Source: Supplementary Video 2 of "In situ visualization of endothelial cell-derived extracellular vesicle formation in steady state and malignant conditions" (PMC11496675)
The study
The authors use two-photon intravital microscopy through the skull bone (calvarium) of living, anaesthetised mice to watch the endothelial cells that line bone marrow blood vessels, and ask how these cells behave and how they dispose of unwanted material, in healthy mice and in mice with blood cancer.

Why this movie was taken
It is one of the time-lapse recordings of the bone marrow vasculature in Flk1-GFP reporter mice, in the part of the study on healthy (steady-state) animals; no leukaemia cells or added dye are listed for it. Green is GFP expressed under the control of Vegfr2 (Flk1), marking endothelial cells, generally in their cytoplasm. Grey is the second harmonic signal from bone collagen. Single panel, a maximum intensity projection of a z stack (5 µm steps). The paper gives 2 to 3 min between time points; the printed clock runs from 0.00 to 174.15 min. Scale bar 50 µm.

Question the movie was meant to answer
Over about three hours, do the GFP-labelled cells lining the vessel change in shape or release any material, and if so, where, when and how?

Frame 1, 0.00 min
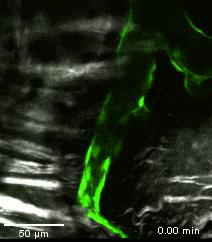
Endothelial cells form the living wall of this marrow vessel, a sheet of flattened cells between flowing blood and blood-forming tissue. GFP driven by Vegfr2 fills their cytoplasm, so the wall stands out as two lines about 15 µm apart in the narrow segment and roughly 25-30 µm apart in the wider channel, flanking an unlabelled lumen. Blood and marrow cells carry no label and stay dark, while collagen of the surrounding bone gives the second harmonic signal. A narrow, strongly GFP-positive segment beside the bone continues into a wider, fainter channel that branches toward other vessels; at its other end the segment bends into a slender branch whose GFP is a solid strip about 5-6 µm wide, with no resolvable lumen. This could be a capillary or arteriole feeding a sinusoid, but flow and vessel type are not shown.

In other work, marrow sinusoidal endothelium is highly permeable and fenestrated, whereas arterial endothelium leaks less [PMC7982081]. Here the test is whether healthy endothelial cells also remodel or shed cytoplasm, which would appear as GFP leaving the wall.

At the start, the cells look spread and elongated along the vessel, with no clearly detached GFP. Cytoplasm is thickest in the narrow segment and in a compact body with fine processes at a corner of the wider wall, probably a perinuclear region or branch point. Faint stretches between them probably reflect thin cytoplasm, low expression or wall outside the imaged depth, rather than true gaps.

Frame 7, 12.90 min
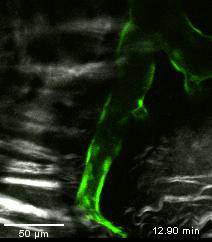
The endothelial wall holds together over these 13 minutes, while one small site in it seems to be slowly reshaping. At the corner of the wider channel, the GFP-filled body becomes more compact and rounded, and its two fine processes now frame a faint loop of cytoplasm. It stays attached to the wall. The change builds over several time points, so it may be real cytoplasmic redistribution, probably by actin-driven movement of thin endothelial folds. At roughly 5 µm across, the body now looks more like a local cytoplasmic thickening than the perinuclear region suggested earlier, though its nucleus cannot be seen.

On the neighbouring vessel, a short process from the wall junction also looks slightly longer. In the narrow segment, GFP becomes thinner and patchier along the bone-facing wall, but nearby collagen detail changes too, so a small depth shift could explain both this and part of the other changes. No GFP-positive fragment has separated into the lumen or marrow.

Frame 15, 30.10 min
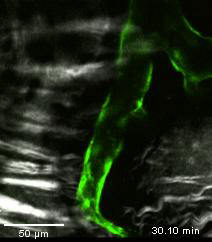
The endothelial cells of the narrow segment are now reorganising their cytoplasm where the vessel bends beside the bone. Uneven GFP there resolves by 21.50 min into a ring roughly 7 to 9 µm across with a GFP-free centre. About two minutes later it looks like a compact bright body, then mottled with small dark holes. It is compact again at 30.10 min, but the whole image is softer then, so small holes may only be blurred out. Further up the same wall, a smaller ring around a dark spot persists from about 21.50 min onward. Cytoplasmic GFP wrapping an unlabelled space fits a large vacuole or engulfed material, but a cup-like membrane fold, or cytoplasm around a nucleus or an unlabelled cell pressing on the wall, would look similar in projection.

At the corner of the wider channel, the body's loop shrinks and the body becomes less rounded, while the neighbouring vessel's process shortens, reversing its apparent growth. Both may be flexible folds, though slight focus drift could contribute. All these structures remain attached to or within the wall, so release is still not shown.

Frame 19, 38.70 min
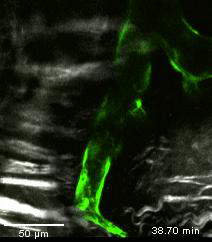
The endothelial cells at the bend keep shifting cytoplasm within the narrow segment, and the segment itself has begun to widen, from about 20 to 22 µm across its outer edges. The bone-facing wall moves outward together with the bone-side collagen, which has shifted about 3 µm as a block, while the opposite wall and the collagen beyond it stay put. This could be passive stretch between tissues moving apart, or the vessel pushing outward. The branch beyond the bend broadens too and begins to show a dim centre close to the bend.

The compact GFP-rich body grows from about 5 µm to a rounded mass of 8-10 µm, and at 36.55 min a GFP-free hole of about 4 µm opens just above it, then is gone two minutes later. Such a short-lived hole fits a vacuole or a closing membrane fold better than a nucleus, which should persist, although a passing unlabelled cell could also exclude GFP. The bone-facing wall retains small dark spots, perhaps vesicles. Faint specks in the lumen nearby are too weak and variable to count as shed cytoplasm.

At the corner of the wider channel, the body spreads its processes into a tripod and looks isolated as the wall beside it fades. The opposite wall changes too, so a depth shift probably hides the connection. The neighbouring vessel's process broadens into a faint fan, again consistent with a flexible fold or altered depth.

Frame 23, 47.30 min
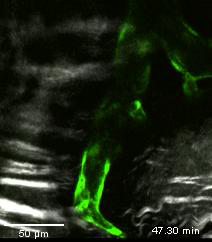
The endothelial cells at the bend again show a GFP-free space that comes and goes. The compact mass becomes pitted at 40.85 min, opens into a ring about 7-8 µm across at 43.00 min and is compact again at 45.15 min, with a fainter loop above it that persists to 47.30 min. A dynamic fold or vacuole fits, but the image is also sharpest at 43.00 min, so focus exaggerates the opening. Unlabelled cells moving past the wall could still contribute. GFP specks in the adjacent lumen are clearest in the same sharp interval, 43.00-45.15 min, then largely fade; none can be followed away, so shedding is unproven. By contrast, the small dark spot in the bone-facing wall persists, as a stable vesicle or vacuole might.

Just past the bend, the branch, a solid strip of GFP at the start, now shows two thin walls around a dim centre, so a lumen has opened or come into view there, while its far part stays solid. The narrow segment reaches about 23 µm.

On the neighbouring vessel, the fan gradually resolves into a pouch about 12 by 15 µm with a dim centre, still joined to the wall, apparently on its marrow side. It could be cytoplasm wrapping a cell or fluid space, or a small branch coming into view. The corner body's tripod closes into a triangular loop, probably through similar folding, though depth drift may contribute.

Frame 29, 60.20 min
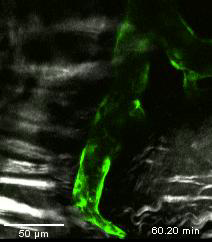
The endothelial cells at the bend continue to open and close small spaces in their cytoplasm while the vessel keeps its course but grows wider: the narrow segment is now about 24-25 µm across, some 4-5 µm more than at the start. The bone-facing wall and the bone-side collagen have moved outward together by about that much, with the opposite side fixed, so tissue displacement may be stretching the vessel. 

The GFP-rich mass carries a hole at 49.45 min, becomes pitted by 53.75 min and is compact again from 55.90 min, a third cycle that suits folds or vacuoles, although holes also show better when the image is sharper. In the bone-facing wall, a GFP-rimmed dark spot of about 3-4 µm sharpens from 53.75 min and lasts to 60.20 min. It lies closer to the bend than the earlier spot, so it may be a vacuole that moved or a second one; its contents are unlabelled.

GFP specks dot the lumen beside the mass from 55.90 min, with others above the narrow segment. They could be tiny shed pieces or the tips of thin folds, but none can be followed leaving the wall.

The neighbouring vessel's pouch gradually opens into a narrow process and faint veil, favouring a flexible fold over a stable branch. The corner body's loop dims, while wall reappears opposite, so depth drift probably contributes to both.

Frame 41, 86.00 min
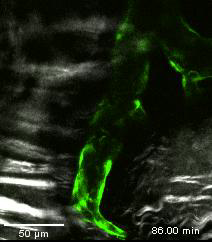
The endothelial cells at the bend produce the clearest candidate for release so far. The mass curls and becomes pitted again from 64.50 min, and a second GFP-rimmed space about 4-5 µm across shows between it and the lumen from 68.80 to 75.25 min. At 77.40 min a round GFP-positive bead about 3-4 µm across stands out on the luminal side of the bone-facing wall, just above a ring in the mass. A faint strand seems to tie it to the wall. The bead is smaller and dimmer in the same place at 79.55 min and gone by 81.70 min. Fading in place fits retraction into the wall, or movement out of the imaged depth, at least as well as a bud shed into the blood; no departure is seen.

The GFP-rimmed dark spot in the bone-facing wall, visible through 77.40 min, is gone by 79.55 min, as the bead fades. A vacuole may have emptied or collapsed, though any link to the bead is a guess. The mass thins into strands, then is compact again at 86.00 min.

The narrow segment keeps widening, to about 26 µm. The neighbouring vessel's veil narrows and a thin loop shows at its junction. Wider-channel wall and collagen change by 86.00 min too, so depth drift may contribute there.

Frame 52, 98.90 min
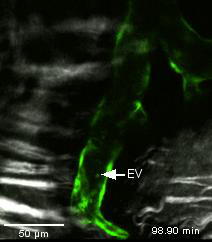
An endothelial cell in the narrow segment appears to bud a small piece of GFP-filled cytoplasm into the lumen. The site is the wall opposite the bone-facing one, not the GFP-rich mass these notes have followed. A faint bump is there from about 92.45 min; at 96.75 min it is a small protrusion the authors label a bleb. By 98.90 min the GFP at the bleb site has roughly halved and a weak speck, a few micrometres across at most, which they label an extracellular vesicle (EV), lies about 7-8 µm from the wall and about as far again along the vessel toward the wider channel.

Loss at the wall with gain in the lumen fits a bleb pinching off within about two minutes, and the authors' smoothed 3D rendering of this field shows a rounded bump leaving the wall. Pinching itself falls between time points. In other cells, blebs inflate within 10-30 s and are pulled back in 1-2 min as an actin cortex re-forms [PMC4632591], so retraction plus an unrelated speck is possible. Material free in fast flow should wash away within one interval; the speck may be tethered, in slow flow, or held near the wall. Earlier lumen specks, equally faint, now deserve more weight as possible vesicles.

The parent wall stays continuous. The mass keeps reshaping; the neighbouring vessel's thin loop has gone by 90.30 min.

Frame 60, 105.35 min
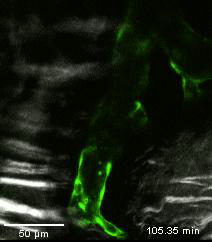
The vesicle candidate stays in the lumen, and a second GFP-positive particle joins it. Already at 101.05 min the labelled speck, or one almost in its place, is a distinct round dot about 3 µm across, only about 4 µm from the middle of the parent wall, closer than the speck of 98.90 min. It is 6-7 µm away at 103.20-105.35 min. A fainter dot appears about 9 µm further toward the wider channel, and both hold their places along the vessel to 105.35 min. This strengthens the case for discrete cytoplasmic pieces, and in the 3D view of this moment both are separate from the side wall throughout the thin imaged slab. Such stability argues against free drift in fast-flowing blood, so they are probably tethered, rolling or stuck near the wall, in very slow flow, or attached to endothelium above or below the slab.

The parent wall thins beside the dots and ends in a thick knob as its extension toward the wider channel fades. Collagen and total GFP both dim by roughly 15-25% from 96.75 to 103.20 min, so the imaged depth has probably shifted; that explains the fading and could have brought the dots into better view.

In the bone-facing wall, a GFP-free space enlarges to about 4 by 7 µm, consistent with a swelling vacuole or opening fold, while the mass forms a small ring at its edge.

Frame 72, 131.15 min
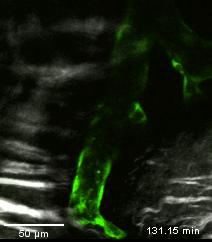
The endothelial cell in the wall opposite the bone appears to draw its bud back, then extend it again. The bright particle wavers between about 4 and 7 µm from the middle of the wall, meets it at 113.95 min and stays in contact for about 11 min. From 124.70 min it bulges out again, joined by a thin GFP bridge at 126.85 min; by 129.00 min it looks separate, and at 131.15 min it is a dot about 3 µm across and 7-8 µm from the wall. Recontact at nearly the same site makes earlier free release less likely and favours a thin, sometimes invisible tether, though a vesicle that docked and left, or a second bleb, is possible. Ordinary blebs in other cells are retracted within 1-2 min [PMC4632591], so this is slower than simple blebbing. The latest gap may be true pinching or an unresolved stalk. The fainter particle, joined by a third at 107.50 min, is barely detectable from 109.65 min; its fate is unknown.

The bone-facing wall's GFP-free space has closed by 109.65 min, leaving no visible sign of where its contents went. The mass opens into a ring, then breaks into strands and specks spreading across the lumen at the bend. This fits folds unfolding or fragmenting, but the next branch also fills in, so endothelium from another depth may contribute.

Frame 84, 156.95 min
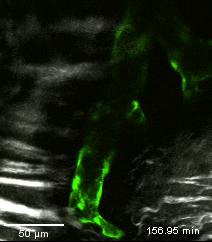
Particles keep station beside the endothelial wall opposite the bone rather than leaving in the blood. Between 131.15 and 133.30 min the bright particle is replaced by one half as bright and about 5 µm further toward the wider channel; it may have moved, or it may be the earlier fainter particle, which had been seen about 2 µm from there, so identity is uncertain. That particle stays within a few micrometres, 7-10 µm from the middle of the wall, and slowly fades until about 152 min. A second, at 139.75 min roughly 12 µm nearer the bend, holds its place 3-6 µm from the wall, sometimes merging with it. Restraint for ten minutes or more argues for tethering or adhesion to endothelium, or very slow flow.

The wall itself bows inward by a few micrometres, most clearly at 144-148 min, and at 154.80 min carries a short row of GFP-rich dots on its luminal side. This fits several small blebs forming or vesicles being recaptured. The comb-like edge at 156.95 min is probably partly line jitter during the scan.

At the bend, the strands form an arch across the lumen at about 142-144 min, then condense into a mass about 7 by 10 µm, with most surrounding specks gone. That reversal favours refolding over lasting fragmentation. A second thickening on the bone-facing wall loses its GFP-free slit and becomes compact.

The corner body's loop opens into a hook as neighbouring processes fade, so depth drift may contribute there.

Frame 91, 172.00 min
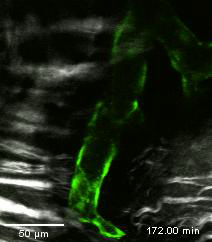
The endothelium at the bend now looks like a broad, thin sheet rather than a compact mass. The mass loosens into strands and grains by 163.40 min. From 167.70 min a faint GFP-positive veil spans most of the lumen, with a slanting margin running inward from the bone-facing wall. The cells may be spreading their cytoplasm, but walls of the wider channel and its neighbour return and nearby collagen detail changes over the same minutes. Probably the imaged depth has shifted onto the vessel's roof or floor, so some earlier folding of the mass may also have been this surface moving in and out of view.

Beside the wall opposite the bone, one small speck keeps almost the same place, about 5 µm from the middle of the wall, from 159.10 through 169.85 min, with its position constant to within about 2 µm. A free vesicle in moving blood should not do this, so the speck is probably a tethered bleb or a vesicle stuck to endothelium. At 172.00 min it is no longer resolved as granular GFP gathers nearer the bend. It is not seen to leave, so attached or adherent material remains likelier than proven release.

The corner body draws out into a slender strand as wall reappears just beyond it, weakening the earlier suggestion of detachment.

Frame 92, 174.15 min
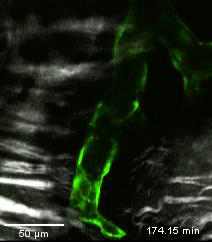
The endothelial cells at the bend keep their sheet-like form in this last interval. The GFP-positive veil and its slanting margin persist across the lumen, with thick cytoplasm still in the bone-facing wall and only grainy rearrangement inside. Four time points of persistence, counted from 167.70 min, fit vessel roof or floor now lying in the imaged depth, though real spreading is not excluded.

In the opposite wall, cytoplasm gathers into a thickening about 4-5 µm wide, with a small step on its marrow side. This could be local contraction or a cell overlap, but a single time point cannot exclude motion during the scan. The corner body keeps a rounded head and thin tail joined toward the wall.

No new particle leaves the endothelium. Over the three hours, healthy endothelial cells repeatedly reshape their cytoplasm and appear to bleb into the lumen within minutes, while the narrow segment widens from about 20 to 27 µm and stays wide. The best release candidate is the bleb and particle of about 97-131 min, and the bead at 77 min is a weaker one. Particles did look separate from the wall, but pinching was never caught, and those that could be followed stayed beside the wall instead of being carried away.

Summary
Endothelial cells form a thin living wall between blood and marrow, and Vegfr2-driven GFP fills their cytoplasm. The vessel keeps its course for 174 min, but the narrow segment widens from about 20 to 28 µm by around 100 min and stays near 27 µm, as the bone-facing wall moves outward in step with the bone-side collagen. At the bend beside bone, GFP-free spaces appear and disappear within minutes (about 21-60 min), consistent with flexible folds or vacuoles, although holes show best in the sharpest images. A bead at the bone-facing wall at 77.40 min fades in place and is gone by 81.70 min. The opposite wall forms a bleb at 96.75 min, followed by a lumen particle at 98.90 min, both labelled by the authors. A particle meets the wall at 113.95 min, stays in contact for about 11 min, extends on a thin bridge at 126.85 min and looks separate from 129.00 min. Later specks hold their places beside this wall, one until 169.85 min. The mass at the bend breaks into strands, regathers by 156.95 min, and gives way to a sheet-like veil from 167.70 min. Collagen and GFP dim together at about 97-103 min, so a depth shift probably explains some changes, and one is also likely for the veil.

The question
The movie answers partly. Shape change is supported: cytoplasm at the bend forms rings, compact masses and strands (21.50-60.20 and 109.65-156.95 min), although image sharpness and depth affect how often holes are seen. Release into the lumen is plausible but unproven. The best sequence is the wall opposite the bone, from a faint bump at about 92-95 min to a bleb at 96.75 min and a separate particle at 98.90 min, as GFP at the bleb site roughly halves. The authors' 3D rendering of this field, which smooths between time points, shows the bump leave the wall and two particles separate from it at 105 min. The bead at 77.40 min is a weaker candidate. No frame catches pinching, and no particle is followed downstream. Recontact at 113.95 min and the bridge at 126.85 min leave a persistent tether, or redocking, possible. Release toward the marrow is not shown.

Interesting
1. The narrow segment widens by about 7-8 µm, mostly between 25 and 100 min, and the branch beyond changes from a solid strip about 5-6 µm wide at 0.00 min to two walls around a dark space, roughly 10 µm across, by the end. Bone-side collagen moves about 7 µm as an intact block, with its pattern preserved, while collagen on the other side moves less than 1 µm, so this is sideways separation rather than only a change of depth. The vessel may be passively stretched as tissues shift, or may be dilating and pushing outward. Confidence is high for the widening, low for its cause. Blood-borne dextran, a fixed bone landmark on both sides and finely spaced z stacks would test it.

2. Cytoplasmic cavities recur at one site at the bend. They may be vacuoles involved in uptake or disposal, or membrane folds shaped by flow. Their visibility follows image sharpness moderately, so the number of cycles is uncertain, but the 21.50 min ring and the 36.55 min hole came and went without a matching change in sharpness. Confidence is moderate that the cytoplasm is dynamic, low about the mechanism. A membrane reporter, fluid-phase tracer and lysosome marker would separate these.

3. Lumen particles stay within about 10 µm of one wall for tens of minutes rather than washing away. In another recording of this study, a vesicle the authors label moves along marrow vessels at only about 5 µm per minute and then stops at endothelium for about 10 min, so slow, wall-guided movement is a real alternative to tethers. Confidence is high that they are restrained, low about how. Fast imaging with labelled red cells and a membrane reporter would measure flow and reveal stalks.

